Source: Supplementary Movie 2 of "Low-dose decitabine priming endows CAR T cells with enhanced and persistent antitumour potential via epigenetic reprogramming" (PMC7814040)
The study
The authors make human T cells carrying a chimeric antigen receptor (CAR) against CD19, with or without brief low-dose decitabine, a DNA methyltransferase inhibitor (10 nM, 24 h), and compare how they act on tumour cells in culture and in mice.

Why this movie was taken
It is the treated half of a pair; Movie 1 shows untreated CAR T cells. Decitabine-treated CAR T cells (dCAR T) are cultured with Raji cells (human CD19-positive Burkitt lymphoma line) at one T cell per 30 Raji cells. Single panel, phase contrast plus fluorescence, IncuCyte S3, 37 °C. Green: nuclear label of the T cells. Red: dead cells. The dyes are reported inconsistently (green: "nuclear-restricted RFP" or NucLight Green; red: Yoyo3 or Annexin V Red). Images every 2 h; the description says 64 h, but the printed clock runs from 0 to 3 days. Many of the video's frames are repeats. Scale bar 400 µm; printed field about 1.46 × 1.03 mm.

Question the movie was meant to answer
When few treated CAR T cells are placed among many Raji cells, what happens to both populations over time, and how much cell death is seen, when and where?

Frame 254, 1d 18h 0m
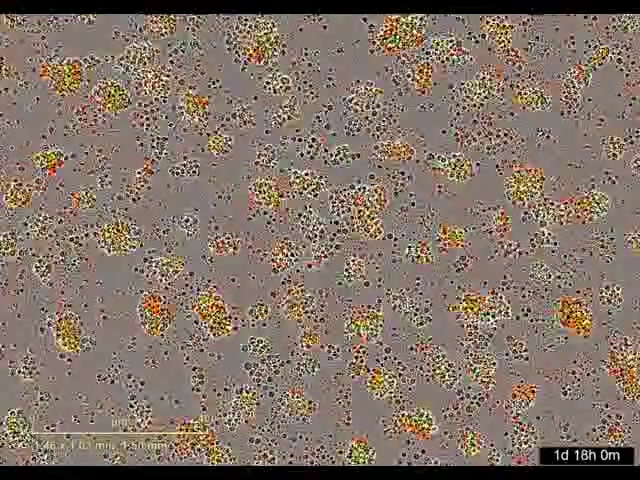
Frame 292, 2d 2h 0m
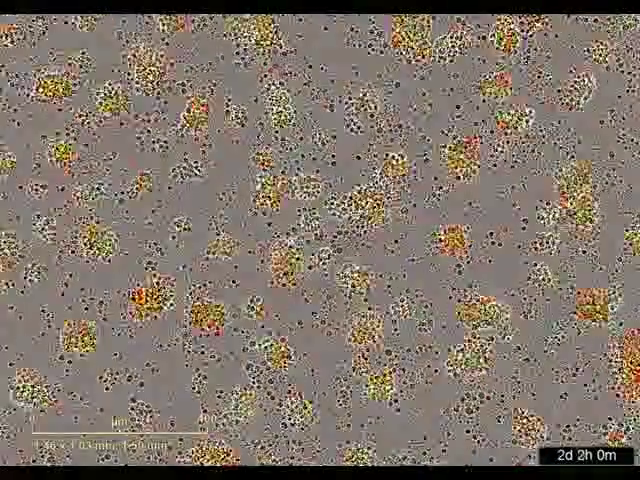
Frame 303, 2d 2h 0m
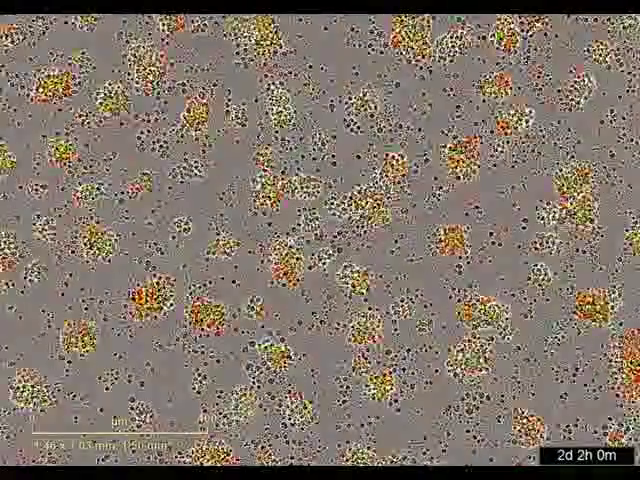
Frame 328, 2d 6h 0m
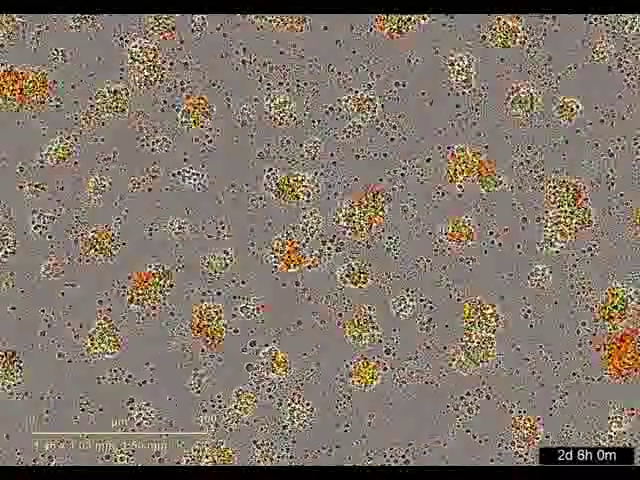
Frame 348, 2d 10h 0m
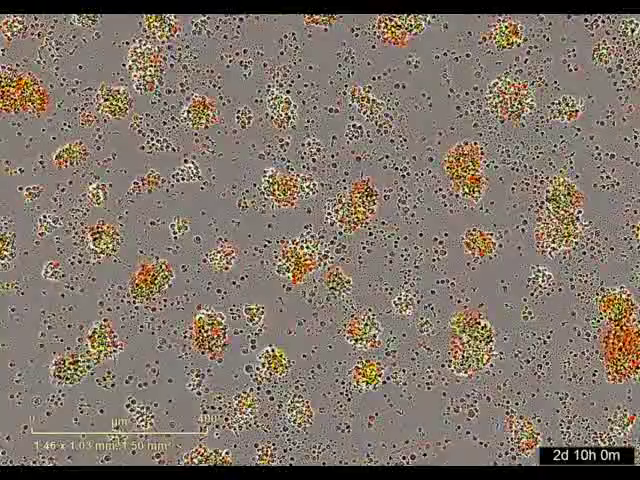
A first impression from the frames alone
A small Raji group goes largely unattacked for more than a day beside clusters rich in T cells and dead cells. The frames show this group staying compact and lightly labelled from the second to the third day, while mixed clusters around it merge and one neighbouring mass becomes death-rich. It shrinks and loosens late, with only brief spotting. T cells can crawl such a gap in well under a day, so distance alone is a weak explanation. I infer that T cells are held inside clusters by abundant antigen, that these Raji cells have low CD19 or adhesion, or that they adhere too weakly to be captured. Retention would mean that efficient clustering itself creates refuges, a possible failure mode for few-T-cell therapy.

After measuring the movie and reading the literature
One tumour cell group stays nearly unlabelled beside killing
In one dish where a few engineered T cells cut down lymphoma cells, one small lymphoma group of three checked showed no clear T-cell or death colour in 26 of 27 images over two days, but it did not grow and is not shown to be a living refuge.

Tests that would settle the claim cannot be run: tracking T cells at minute scale, separate colour channels, and viability or CD19 staining. What was run came out partly against it.

One treated CAR T cell among about thirty Raji cells gives clusters with T-cell green and death red. The reader saw a pale Raji group on the right staying apart and suspected that clustering makes refuges.

That group is the weaker example. It is pale from 40 to 62 h, but within the range of small groups. It had yellow cores on the first day, jumps and seems to fuse at 64 h, then reddens and turns yellow, above 88% of clusters at 72 h. Insecure identity is one of the reader's own refuting conditions.

A group left of centre is better, 1 of 3 checked. In 27 images from 22 to 72 h it shows no yellow or red above threshold, and no green in 26; at 40 h a faint green patch covers its left half. Coloured pixels lie within about 90 µm in 24 of 27 images, and it averages the 3rd percentile of size-matched groups. From 40 h it is the only 1 of 11 well-linked groups to stay pale throughout. A looser test finds many always-pale patches, so rarity is not established.

It is not shown to be a living refuge. One counter gives about 20 bodies at 24 h and 18 at 72 h with shrinking cores; another gives 25 and 37, and its halo area grows. Either way it falls short of the fourfold rise expected of freely dividing Raji (established knowledge), so it is slowed, damaged or losing cells. Visible green falls with time and colour is compressed, so missing colour is not missing T cells.

The simplest inference is uneven seeding with local capture: about half of such groups would start without a T cell, and engaged T cells recruit others by chemokines, as the nearest opened paper shows (PMC7669268). Duration is the main evidence against chance alone. Retention by antigen, low CD19 and poor adhesion are untested. Red in clusters may include dying 4-1BB CAR T cells (PMC11291893).

Movie 1 cannot test this, being mostly unlabelled lawn. Fig. 3b shows similar pale groups without comment, with row labels opposite to the movies, and Fig. 3c shows incomplete lysis. What is left as new is one pale group in one field, cause unknown.

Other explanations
1. The left group is arrested, cytokine-damaged or dying without resolvable red (about 20%). For: no net growth in 48 h where unattacked Raji should roughly double daily (established knowledge), and cores shrink. Against: phase-bright and cohesive; sizes are near the 2.3 µm pixel limit; counts noisy. A viability test cannot be run here.
2. T-cell visits below detection, killing balanced by division or cell loss (about 12%). For: faint green over half the group at 40 h, 2 h sampling, compressed colour, visible green falling from 1.2% to 0.35% of pixels, a label that may dilute. Against: no red in it in 27 images; neighbours show colour in the same images.
3. T cells held in clusters by antigen, making a refuge (about 5%). For: 70-91% of green lies in dense areas, though this mask also covers 23-43% of the field. Against: no T-cell track can be made; the right group becomes labelled; the left group does not grow.
4. Low CD19 or adhesion (about 3%). For: would give persistence. Against: no stain; the group coheres; Raji is normally CD19-high.
Compression artefact alone is unlikely, as the group persists in phase and nearby clusters keep colour.

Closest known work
Nearest: PMC7669268 (passages opened). Same: T cells engaging cognate targets, CAR T cells included, recruit more T cells by CCL3/CCL4; no recruitment where targets are not recognised. Different: 3D tumouroids; no cognate spared group followed for days in the passages read. Left as new: only one small pale group watched for two days in 2D, cause unknown.
PMC11291893 (passages opened): 4-1BB CAR T cells cluster through ICAM-1 and have more Annexin V-positive cells. Same: the source's CAR is 4-1BB, so red in clusters may include dying T cells. Different: T cells alone.
PMC9315201 (passages opened): agent-based CAR T model; killing over days at low ratio. Different: no cluster-made refuge in the passages read.
PMC7386628 (not opened, abstract only): heterogeneous CTL killing. Different: per-T-cell differences.
PMC5570333 (not opened, abstract only): bystander killing by BiTE; bears on the damage rival.

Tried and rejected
Laplacian-of-Gaussian body size hit its lower limit and was dropped; its counts did detect Movie 1's growth (1,786 to 2,853) against a flatter Movie 2 (1,933 to 2,412). By that same counter the left group reads 21 at 22 h, 25 at 24 h and 37 at 72 h, though 33-39 already by 26-48 h; this disagrees with the 20-to-18 count at the ends, so modest early growth cannot be excluded. Its halo area also rose from 328 px at 24 h to 587 px at 72 h, which speaks against shrinkage. Image correlation did not separate living from static cells (left 0.14-0.47; random 10th-90th percentile 0.13-0.29). The fixed-site persistence test is lenient and uninformative on rarity. The cluster mask is crude. A check gave no output.

